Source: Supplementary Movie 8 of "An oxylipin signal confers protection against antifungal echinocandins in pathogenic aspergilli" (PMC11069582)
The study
The authors grow Aspergillus fumigatus and related species with echinocandins, drugs that inhibit beta-1,3-glucan synthase and so disturb the fungal cell wall. They test what 5,8-diHODE, a signalling oxylipin the fungus makes itself, does to the response to these drugs.

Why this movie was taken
It is the combined-treatment condition in a set of four for the wild-type lab strain CEA10 (vehicle, oxylipin alone, drug alone, both). Conidia (spores) are in liquid glucose minimal medium (GMM) at 37 °C with 2 µg/mL caspofungin plus 10 µg/mL 5,8-diHODE. Single panel, phase microscopy, 10X objective, no fluorescent marker; grey levels show only how the cells diffract light. Images were taken every 15 min for 21 h, from 3 h to 24 h after inoculation; no clock is printed. Scale bar 100 µm.

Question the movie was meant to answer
How do the conidia and any growth from them behave over a day with both compounds present, in form, extent and integrity?

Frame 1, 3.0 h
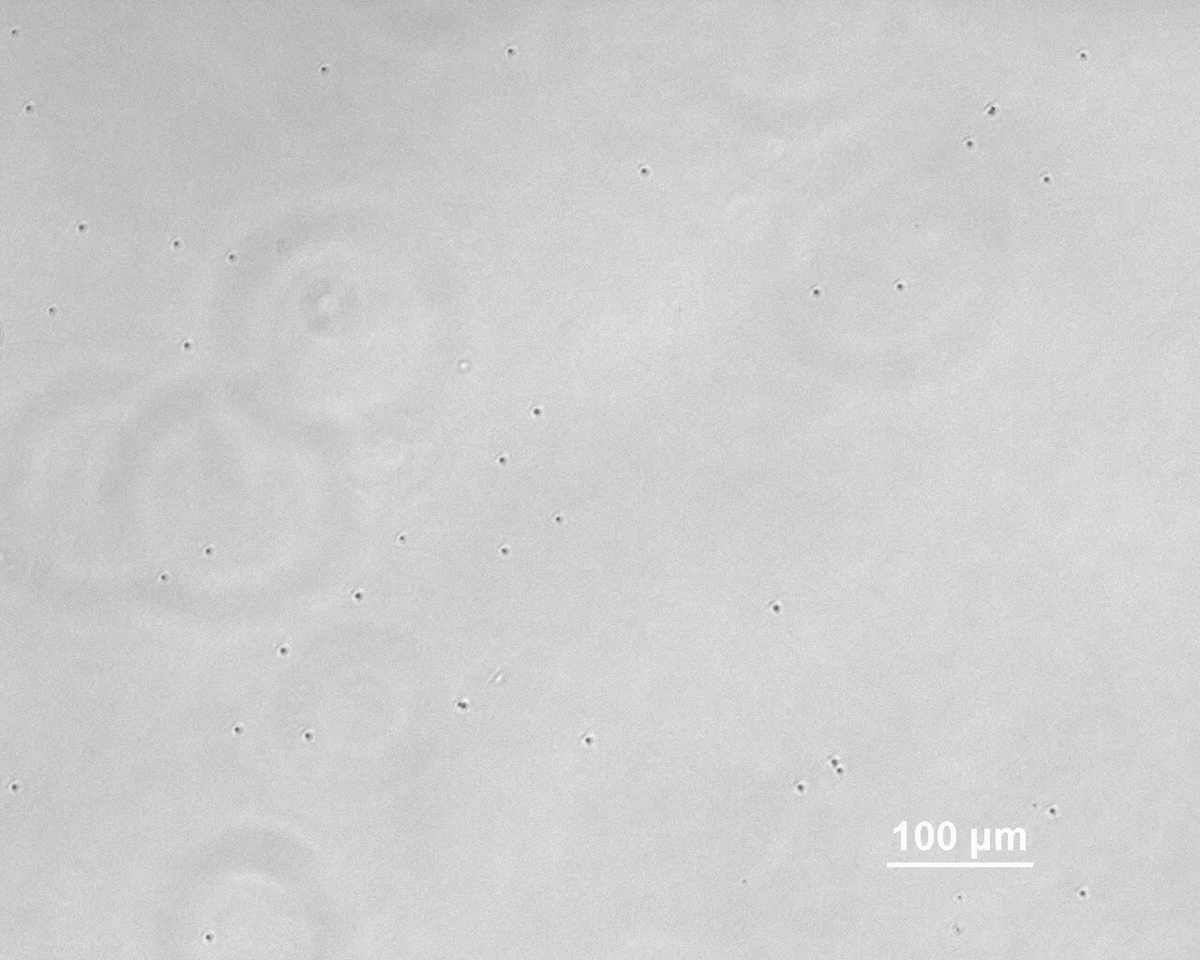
The conidia of *Aspergillus fumigatus* CEA10 are still single, rounded cells with no germ tubes at 3 h, so any activity is in the stage before polarised growth. About three dozen lie scattered across the field, nearly all apart from one another, each a compact body only a few micrometres wide. Whether they have begun to swell cannot be judged at 10X from one time point.

In glucose medium at 37 °C, conidia normally break dormancy, take up water and swell evenly while remodelling their wall, then pick one site and push out a germ tube. That tube extends at its tip, where secretory vesicles deliver wall synthases and new membrane, and later branches into a mycelium. Chitin and beta-1,3-glucan make the wall strong enough to hold turgor. Caspofungin inhibits the glucan synthase Fks1, which works at growing tips; in other work on this fungus, it stunts hyphae, makes them branch heavily and bursts some tips, while often leaving the rest alive. 5,8-diHODE is the fungus's own oxylipin, known from other work to promote lateral branching.

The experiment asks how growth and wall integrity fare with both present. Little can show until the cells demand new wall, so this frame is the baseline.

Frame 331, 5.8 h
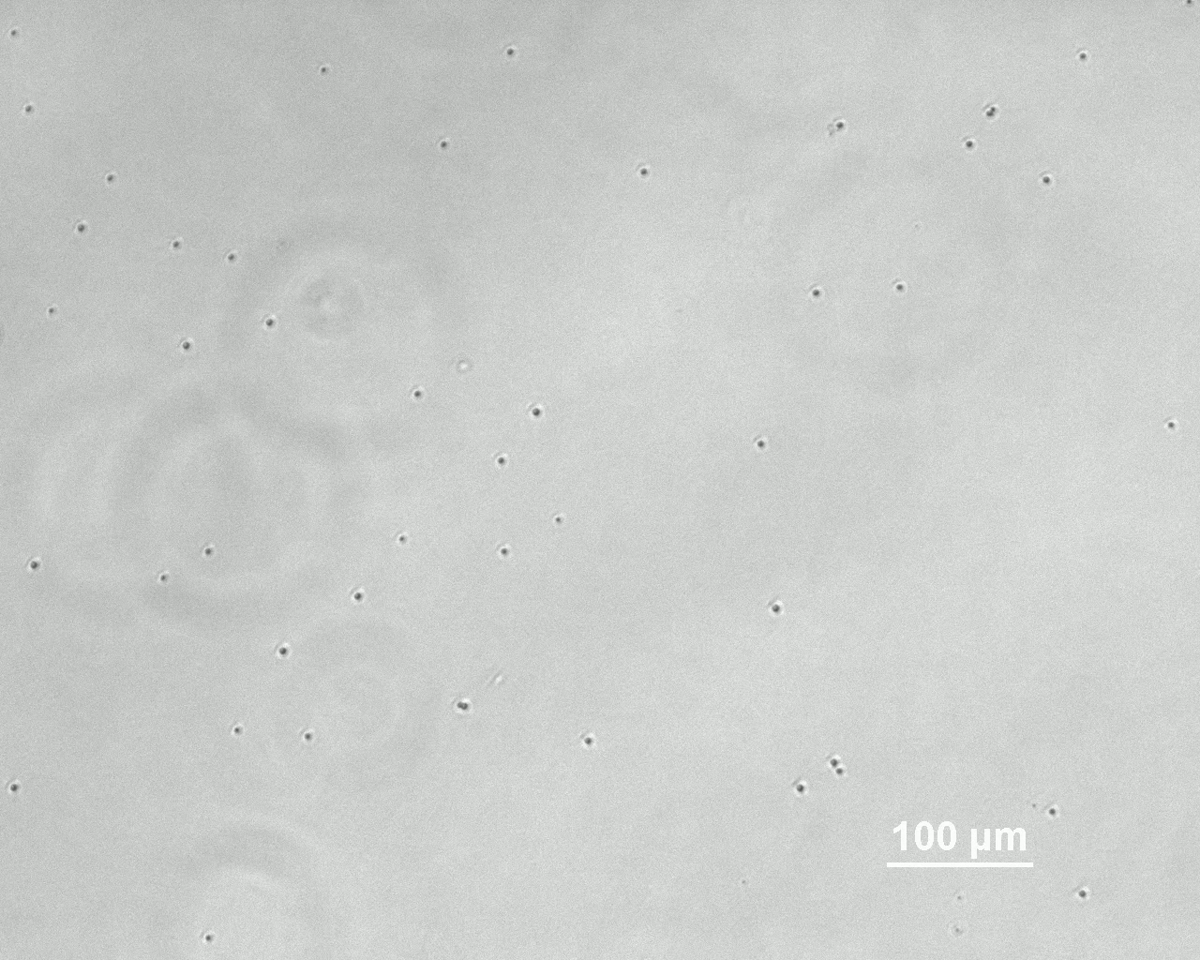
The conidia are still in the isotropic stage before germination: at 5.8 h none has a visible germ tube, and every cell present at 3 h remains as a compact, rounded body. Several look slightly larger and more contrasted, while others have barely changed. This fits uneven swelling, probably from water uptake and wall loosening as dormancy breaks, but the difference is near the limit of 10X phase and small focus shifts could mimic it.

About nine more conidia have joined the field, each appearing abruptly at full size and then staying put. They most likely settled from the liquid above, since conidia do not multiply by dividing, so the rise in number is not growth.

No conidium has visibly burst or faded. In similar cultures germ tubes commonly emerge at about 6 to 8 h, so their absence does not yet show inhibition. The test of the wall comes when a cell polarises and Fks1 is needed at a growing tip.

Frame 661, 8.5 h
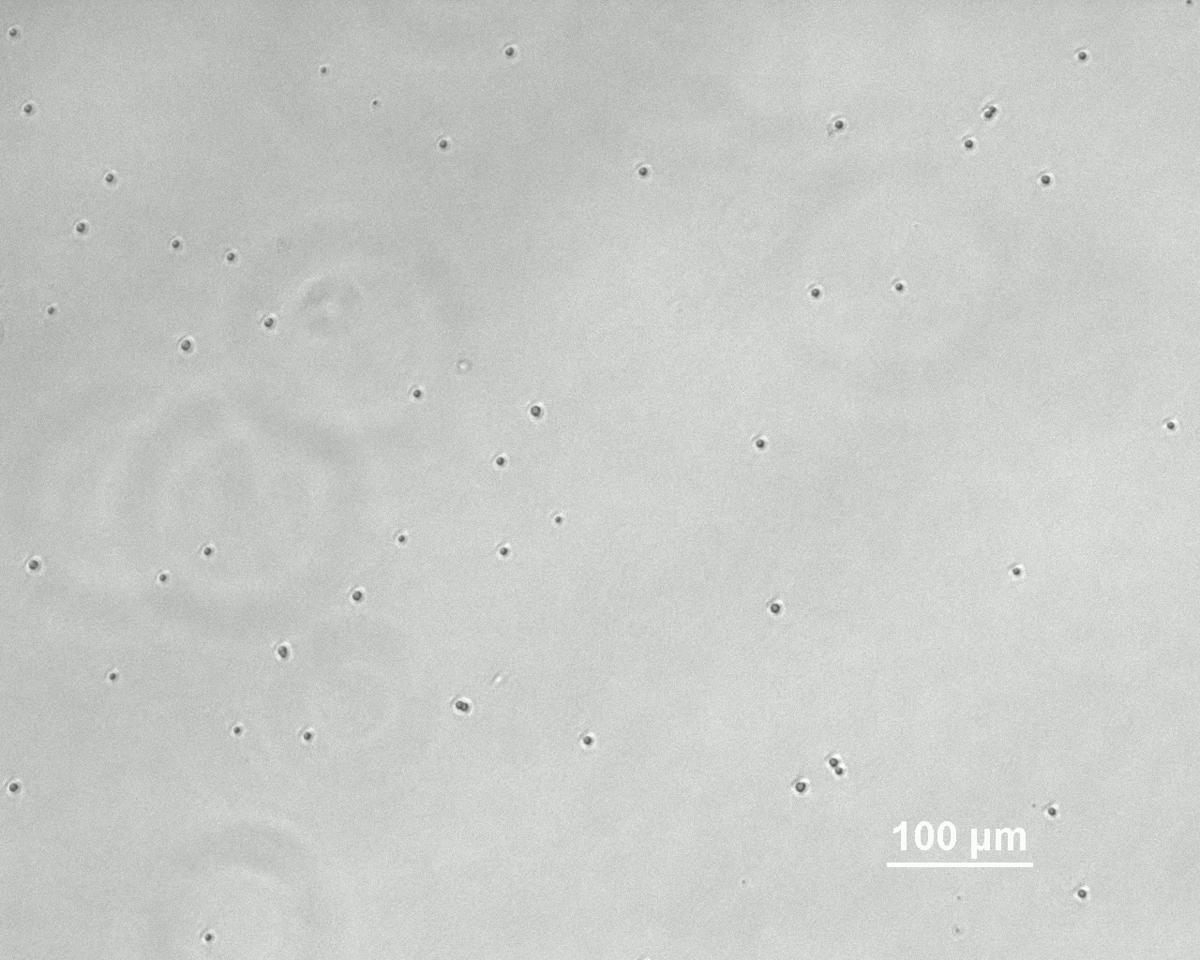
The conidia are now swelling, which strengthens the tentative reading at 5.8 h: most cells have become gradually larger, with a darker, wider body and a stronger halo, while holding their positions. Their median footprint has about doubled since 3 h. Wall loosening and turgor-driven water uptake probably drive this, along with renewed metabolism on glucose. The cells are not synchronous, as several small conidia have barely changed while others have clearly enlarged.

A few of the largest look slightly out of round, which could be a first bulge as they choose a growth site, but at 10X no distinct germ tube can be made out. Germination is therefore at its threshold. Swelling matches the vehicle movie, but polarity runs a little behind it, since several vehicle-treated spores already bear short tubes at this hour.

No cell has visibly burst or faded, so the wall is holding turgor during swelling despite caspofungin, probably because much of it was built before drug exposure. Three or so newcomers appear abruptly, again most likely by settling.

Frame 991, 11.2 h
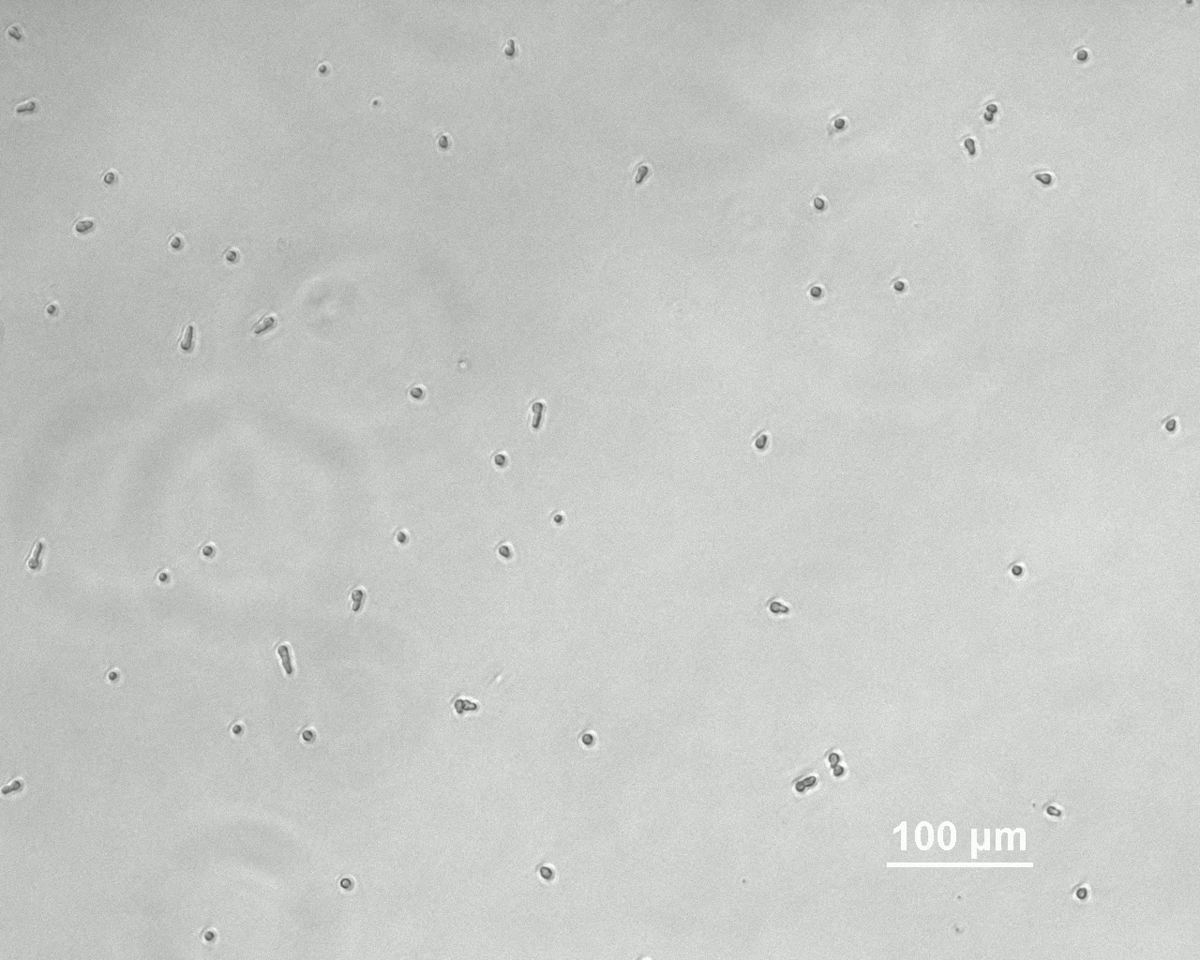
The conidia have now broken symmetry. By 11.2 h roughly two-fifths have pushed out a germ tube, so glucan synthase inhibition has not blocked polarity or the start of tip growth. The largest cells at 8.5 h went first, with three clearly elongated by 9.0 h and most others following between about 9.5 and 11 h. This supports reading their out-of-round shape as early bulges, and suggests a cell must swell to a certain size or state before it polarises. Cells that were small then are mostly still round.

The longest germlings reach about 20–25 µm including the spore, which implies tip advance of only several micrometres per hour. Their tubes are short and blunt but, at about 4 µm across, no wider than those of vehicle-treated germlings. In that control rather more than half the spores have germinated by now and the longest tubes exceed 40 µm. The combined treatment thus costs mainly extension, and nothing yet shows a tip yielding sideways to turgor.

No germling shows a clear branch or burst, whereas at least two have already emptied in the companion movie with caspofungin alone. Chitin and pre-existing or residual glucan probably help hold turgor. A few more conidia have settled in.

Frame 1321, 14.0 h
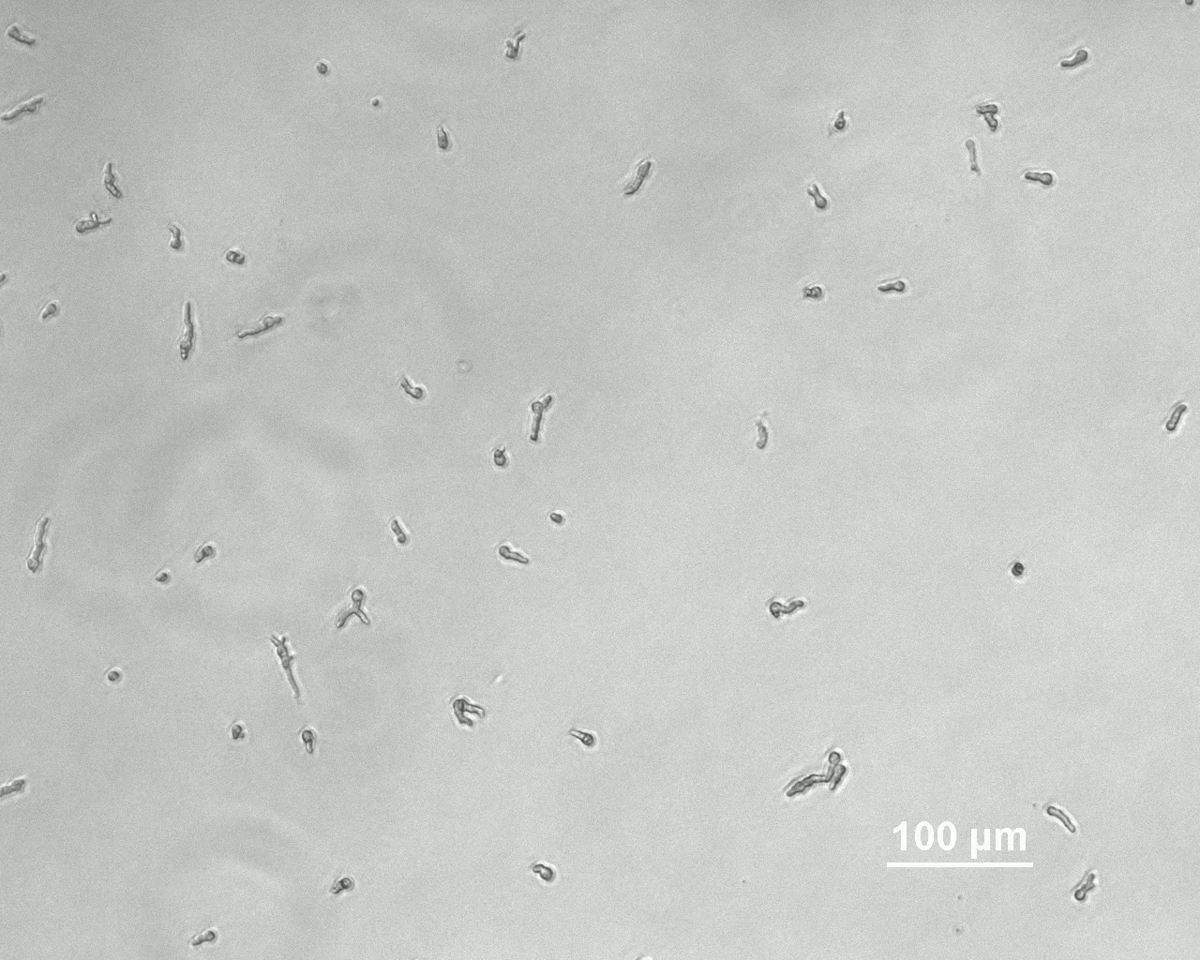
Germination has spread to most of the population, and the early germlings now set up extra growth sites while still very short. By 14 h only a few cells remain round. The longest germling measures about 50 µm and the next ones 35–40 µm, so each tip gains only several micrometres per hour. Vehicle-treated tubes advance roughly 10–30 µm per hour over the same period, so extension is strongly restrained here. Several germlings bear two tubes, and others have side knobs or a bent, lumpy outline. Vesicle delivery is probably being shared among competing polarity sites. Glucan-synthase inhibition and the branch-promoting oxylipin could both contribute, and a second germ tube can also arise normally.

The first wall failures appear, and they are sudden. One germling, solid at 13.25 h, is a pale shell by 13.5 h, with a tuft of material at its tip. A second empties between 13.75 and 14.0 h and leaves a faint cloud beyond its tip. Such a step within 15 min, followed by no growth, fits tip bursting and loss of cytoplasm rather than drift out of focus. In the longest germling only the far part of the main tube pales, at about 13.75 h, while the spore end stays solid and goes on branching, so leakage can already be contained, probably at a septum. Neighbours keep extending.

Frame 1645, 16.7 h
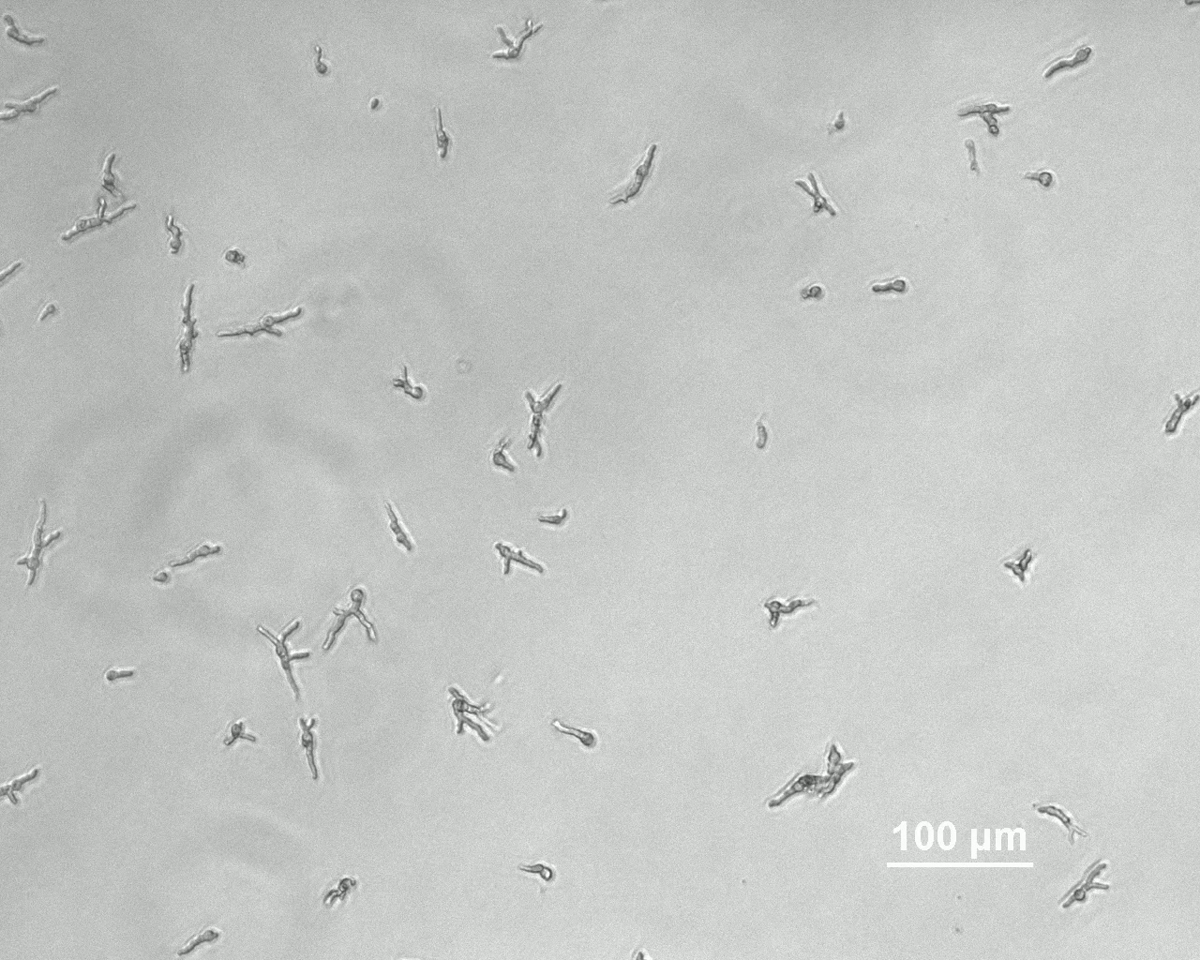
The surviving germlings now grow by multiplying tips rather than running one leader, and each becomes a compact, forked colony. One germling extended from both ends, from about 33 to 60 µm, so each tip advanced only about 5 µm per hour. In the longest one, the tube that paled at about 13.75 h never moved again, while branches behind it lengthened. Growth thus passes from a burst apex to new polarity sites, and the oxylipin's branch-promoting activity could add to this. Many recent tubes look slimmer than the early stubs, so new tips can still make a wall that holds a tubular shape, perhaps rich in chitin.

Late spores keep joining: a large round cell first loses its roundness at about 15.3 h and bears three tubes by 16.7 h.

More tips fail, but mostly one part at a time. A stubby germling's tube thins from about 14.25 h and leaves a rounded spore that shows a small new bulge by 16.5 h. Another germling had just split its tip into a fork when the fork emptied, between 16.25 and 16.5 h, yet the body behind it stays dark up to a sharp boundary. That boundary is probably a plugged septum, though none is resolved. The two germlings that emptied whole by 14 h have not grown since, which supports their death, and a couple of other short ones have arrested or shrunk.

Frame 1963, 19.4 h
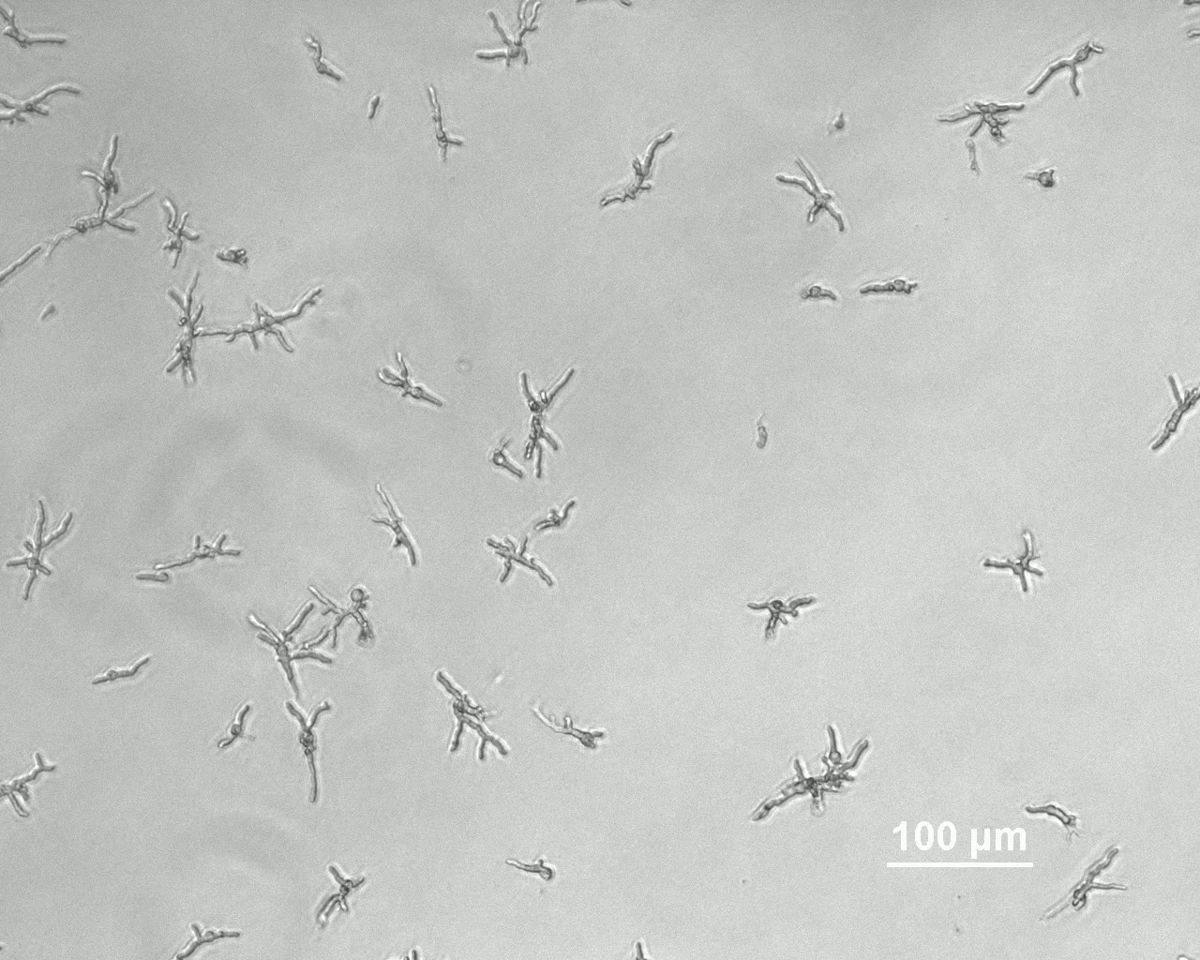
The survivors are becoming radiating, many-tipped colonies, and new polarity sites now arise along older tubes and near spores, not just at the ends. One two-ended germling gained several mid-length branches while its outer tip advanced about 7 µm per hour, and a three-armed one now has about five tips. Growth is thus persistent but divided among many slow apices.

Damage is confined to part of a germling, and the rest resumes growth. The germling whose forked tip emptied at 16.5 h has extended a new tip from its opposite end by 18 h, while the empty fork stays unchanged. Few tips are lost for the next two hours. Then at 19.0 h one straight arm goes from solid to a pale shell within 15 min, and by 19.25 h a branched arm of another colony has done the same, with the spore bodies behind them still solid. The tips probably burst and emptied while a septum, plugged by a Woronin body, sealed off living cytoplasm. In other work strains of this fungus that cannot make septa lose this protection against echinocandins (PMC8376064), but no septum is resolved here.

A few short germlings remain arrested or paler, while a small late spore has elongated. Two colonies touched by about 18 h, but fusion cannot be judged.

